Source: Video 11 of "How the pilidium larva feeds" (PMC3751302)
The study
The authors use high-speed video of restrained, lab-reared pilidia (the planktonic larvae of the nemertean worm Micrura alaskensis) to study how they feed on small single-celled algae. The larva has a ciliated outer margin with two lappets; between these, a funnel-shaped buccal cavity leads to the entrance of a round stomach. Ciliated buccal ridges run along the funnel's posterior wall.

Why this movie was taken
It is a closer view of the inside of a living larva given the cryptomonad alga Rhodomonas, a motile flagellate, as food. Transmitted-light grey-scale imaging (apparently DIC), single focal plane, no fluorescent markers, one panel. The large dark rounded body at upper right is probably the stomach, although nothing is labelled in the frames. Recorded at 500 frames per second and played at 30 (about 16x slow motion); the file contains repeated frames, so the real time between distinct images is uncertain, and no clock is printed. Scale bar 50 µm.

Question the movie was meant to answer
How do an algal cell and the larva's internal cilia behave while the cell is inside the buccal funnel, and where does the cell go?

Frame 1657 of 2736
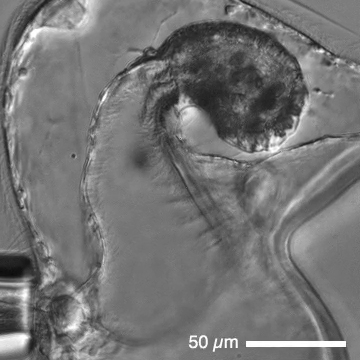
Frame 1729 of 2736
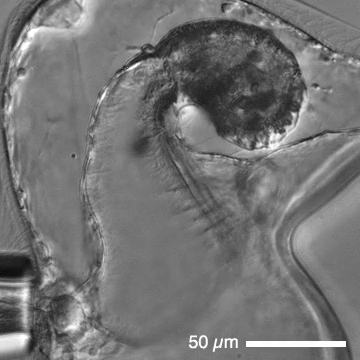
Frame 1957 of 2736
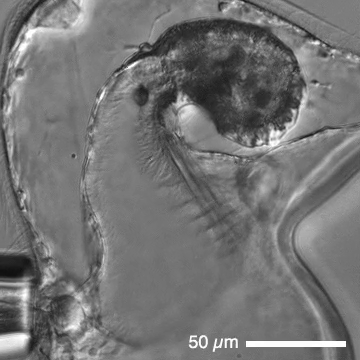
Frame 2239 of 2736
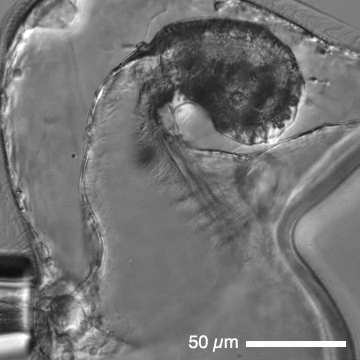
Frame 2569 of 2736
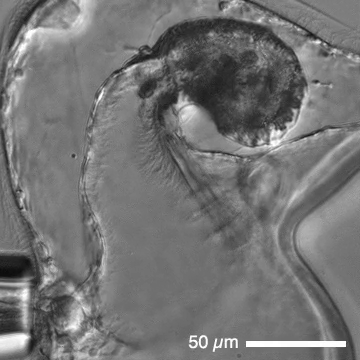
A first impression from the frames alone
Third and fourth approaches follow almost the same track at similar pace but end in opposite outcomes. In both approaches the cell is a blur beside the inner ridge, edges away into the lumen, rounds the bend and sharpens just outside the entrance. Sampled positions at 1795, 1873 and 1951 nearly match those at 2341, 2419 and 2497. Such repetition suggests a fixed stream path that sets transport, with the fate decided only in the last micrometres. This makes a natural paired comparison: escape near 1971 versus ingestion near 2650-2670.

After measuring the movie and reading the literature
Two similar trips to stomach, different endings
In one recording, one captured alga made two of its four trips to a worm larva's stomach entrance along paths about one micrometre apart at the end, jumping away once and being swallowed once, but the passage is so narrow that this closeness is not surprising and the authors had already plotted both trips.

Two tests the claim needs cannot be run: a map of flow with passive tracers, and the same comparison in other cells. None of the five other movies opened shows a resolved repeat approach. A third, a null for the agreement, I ran, and it weakens the claim.

One Rhodomonas cell in one pilidium approaches the stomach entrance four times, escaping three times and being swallowed once. The first reader saw that trips 3 and 4 nearly coincide. Over the last 27 µm of height this is true: at equal heights they differ sideways by 0.86 µm on average and at most about 2 µm, with or without correcting for the larva's movement. Their net speeds are alike, 56 and 66 µm/s, although they pause at different places. Higher up the path they are 2-6 µm apart, so they converge and do not retrace a whole route.

How surprising is the convergence? The gap between the ciliary fringes is about 11-13 µm and the cell about 9 by 10-13 µm. Little sideways room remains. Two random positions in a 4 µm range would be this close 38% of the time, and in 8 µm, 20%. The other five pairs of trips differ by 1.4-3.2 µm on average. Thus one pair of six is especially close, and it was picked because it looked close. Similar sharpness of the two images is weak support, because trip 2 also correlates and overall darkness does not match.

My earlier reading, that the edge of the ridge cilia guides the cell, is now lowered. The distance from that edge varies by more than the two tracks differ. Draught and confinement remain the simplest account. A fixed stream alone is neither shown nor excluded; Fig 6F shows one rejected bead leaving by another route.

The endings differ late. Trip 3 ends in a sudden displacement by frames 1976-1986; on trip 4 the cell lingers for about a quarter second and slides in, while the stomach wall shifts 1-2 µm. Whether fate is settled only there is untested, with one ingestion. Trip 1 waited and still jumped. An ejectisome cause is the authors' inference.

Fig 7D already plots both trips and both outcomes, with most jumps beginning near the entrance. The sideways coincidence is the only addition, and it is small.

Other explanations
(a) A fixed stream path that alone sets transport, ~15%. For: late convergence. Against: stop-start speeds, and the first reader's own refuter is partly met by Fig 6F, where 1 bead left through the ridges and gutter by another route; that was a rejection, so it is not decisive. No passive-tracer map exists.
(b) Chance agreement of one pair picked from six, ~15%: P about 0.2-0.4 for accessible widths of 4-8 µm (one correlated path, so indicative only).
(c) Towing by a strand seen touching the cell in both approaches, ~5%; similar dark strands lie there without the cell.
Fate, separately: 'decided only in the last micrometres' is not tested, with 1 ingestion against 3 escapes. Earlier jumps using up ejectisomes is not excluded. The stomach shifts 1-2 µm from about frame 2571 as the cell enters and does not at 1901-1971: active swallowing or passive stretching. Waiting time does not sort fates: approach 1 waited long and jumped.

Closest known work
PMC3751302 (opened) is the nearest: same movie, same approaches, distance-time plot, escape near the entrance, draught. Left as new: only the sideways separation of one pair (~0.9 µm) and its comparison with five other pairs. Not opened, abstracts only: PMC7240303 (prey entering then leaving the mouth of fish larvae, related to flow reversal) and PMC3483301 (prey capture by copepod nauplii). Neither abstract concerns repeated approaches in a pilidium. The search covered openly licensed papers only.

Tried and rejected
Same track throughout (rejected: upstream 2-6 µm apart). Guide rail along the ridge-cilia edge (not supported: edge offset varies more than tracks 3 and 4 differ). Equal pace as a rule (approach 2 ~3 times faster near the end). Waiting time as predictor of fate (approach 1). Ridge beat frequency (10 ms sampling, possible aliasing; not used). Drift as cause. Bead or flow map: cannot be run, no tracer movie of this view. Tracking in every distinct frame: cannot be run, every fifth frame only.

